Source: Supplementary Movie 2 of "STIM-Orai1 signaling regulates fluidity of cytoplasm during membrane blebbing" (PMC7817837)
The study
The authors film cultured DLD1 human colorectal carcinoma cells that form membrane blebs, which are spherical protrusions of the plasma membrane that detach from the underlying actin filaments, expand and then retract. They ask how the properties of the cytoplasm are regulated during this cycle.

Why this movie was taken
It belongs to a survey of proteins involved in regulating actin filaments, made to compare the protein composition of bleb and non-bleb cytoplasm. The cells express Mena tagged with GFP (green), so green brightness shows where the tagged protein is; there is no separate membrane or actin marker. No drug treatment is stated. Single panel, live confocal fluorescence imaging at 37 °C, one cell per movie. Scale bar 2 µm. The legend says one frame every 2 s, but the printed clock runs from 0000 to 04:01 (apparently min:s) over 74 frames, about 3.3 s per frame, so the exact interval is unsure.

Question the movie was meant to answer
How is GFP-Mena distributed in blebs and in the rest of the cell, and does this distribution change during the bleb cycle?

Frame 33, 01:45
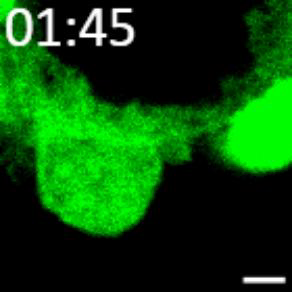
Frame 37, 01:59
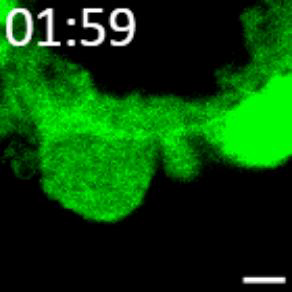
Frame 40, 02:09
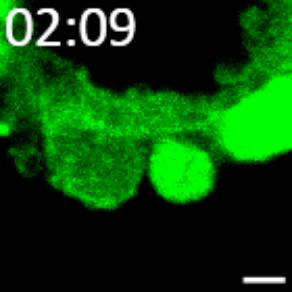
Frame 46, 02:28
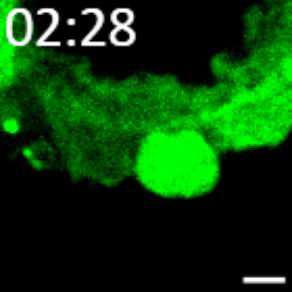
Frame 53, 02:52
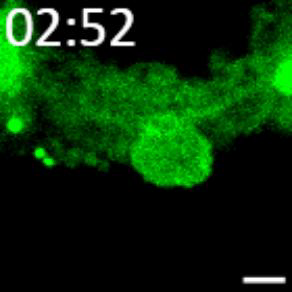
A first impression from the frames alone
Mena builds up progressively during inflation and stays behind a sharp step at the bleb base after filling stops. Seen: the bleb starts near the brightness of adjoining cytoplasm (01:59), becomes far brighter while inflating (02:02-02:15) and reaches saturation. It keeps an abrupt boundary at its base until about 02:28-02:35, although its size has plateaued. Established: freely soluble protein would be expected to equalise across an open micrometre-scale neck within seconds. Inference: the bleb concentrates Mena after it opens, by binding or by one-way or restricted passage at the neck, instead of only receiving average cytosol. Saturation hides the true peak, and the neck may lie out of plane.

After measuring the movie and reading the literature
Mena is held in a freshly inflated bleb
One newly inflating bleb becomes much richer in GFP-Mena than the cytoplasm beside it and keeps a clear edge at its base for about half a minute after it stops growing; the enrichment is plotted in the source paper and a 2026 paper offers a mechanism, while another bleb in the same movie shows no such edge towards the bright cytoplasm beside it.

The main limits first. The movie is clipped, single-plane and has no volume marker, and the clear base step is seen in 1 of 3 expanding blebs. The large left bleb runs smoothly into the bright cytoplasm on its left, about 200-240 all along the line. The right bleb does jump against the thin strip, but its attachment lies outside the view. Brightening and fading occurs in 3 of 3.

For the bleb described, the observation stands in part. Its core goes from 98 to 246 between f36 and f39, while its area grows until f43. Later filling is hidden: up to 93% of core pixels are clipped. Some of the early rise may be a blurred young bleb filling the optical section. Retention is firmer. Cytoplasm beyond the base stays at 129-147, while just inside is 234, 216 and 197 at f50-52, when clipping has ended, 23-30 s after maximum size by the printed clock. The excess has gone by f53-54. In f39-49 the edge is about as narrow as the bleb's outer rim, but clipping sharpens it, and by f50-52 it has become a ramp.

Why Mena is retained is not shown here. The paper supplies the volume control: Mena bleb-to-body ratio about 2.3, RFP about 1.3 at most (Fig. 1k, five experiments). That argues against thickness or excluded volume as the main cause. Diffusion through an open micrometre neck should empty such a bleb in seconds (my estimate), so binding, large complexes or sieving is needed; neck size is unseen and no photoactivation test was found. The smooth left bleb argues against a barrier at every base.

The source authors called the mechanism unclear. PMC13083957, in the same cells, reports that Mena enrichment disappears without CaMKII, that CaMKII pulls down Mena, and that rescue needs the substrate-binding pocket. Its authors infer trapping of large assemblies by the denser mesh of the cell body. PMC13213987 describes the bleb base as a biochemical boundary with residual cortex. The calcium movie shows a similar contrast in one bleb (Fig. 2), with a different reporter.

So enrichment and decay are in Fig. 1g-k, with this very bleb in 1g, and the reader's inference is published elsewhere as a hypothesis with genetic support. What remains is small: why the base step differs between neighbouring blebs, and whether release is abrupt. Unclipped volumetric imaging with RFP and photoactivation at the neck would settle both.

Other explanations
1. Excluded volume or optical thickness. For: raised by referee 2; early blur; no volume marker here; thin or organelle-filled strip; the left bleb contrasts only with the thin strip, not with thick bright cytoplasm. Against: RFP ratio about 1.3 versus 2.3; core falls below the body later while the area falls modestly. About 12% as main cause; minor contributor likely.
2. Mena freed from severed cortical filaments or surplus filament ends: the source authors' suggestion. Against: dependence on CaMKII and its substrate-binding pocket. Could coexist; about 10%.
3. Narrow neck or leftover cortex at the base, without binding. For: bright line at the base and a dim gap at f38-40; residual cortex at bleb bases reported; step differs between blebs, as neck geometry would. Against: RFP hardly enriched, so the filter must be selective. About 8% alone; plausible as the sieving half of the best explanation.
4. Out-of-plane supply or overlap with a Mena-rich region: cannot be excluded for this single bleb; does not explain the averaged Fig. 1k. About 5%.
5. Display clipping: makes the f41-49 plateau and edge look flatter and sharper; cannot make the f50-52 excess. Rejected as full explanation.

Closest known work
Nearest: PMC13083957 (EMBO J 2026; opened in passages). Same: DLD1 blebs, GFP-Mena enrichment, dependence on CaMKII, proposed trapping by actin/ribosome mesh, proposed 'significant and abrupt change in protein concentration between the bleb and cell body'. Differs: no profile of this bleb's base in the passages read. 
PMC13213987 (PNAS 2026; opened in passages): bleb/body interface as a biochemical boundary, Mena-rich regions beside it, residual cortex that may maintain it.
PMC7817837 (source; opened): enrichment and decay against RFP, no trapping mechanism.
Left as new: only that the base step differs between blebs of one cell, and its timing in one bleb.

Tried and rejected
Steepest-gradient base detection jumped to another edge at f38, f48-49 and from f51, so fixed regions were used instead. Mask areas at f37-38 merge with neighbours and were not used. Decay was not fitted before f48 because of clipping. Base step in the other two blebs: tested, clear in neither, and my earlier wording that they show the same behaviour is narrowed to brightening and fading. Movie 3, unsaturated: bleb versus body 151 versus 53 near peak and 100 versus 90 later (f17 and f31), so the method recovers a known case. Movies 1, 4, 5 and 7 were not opened; by their legends none carries Mena or an inert volume marker. Searches for photobleaching across a bleb neck gave no direct test.

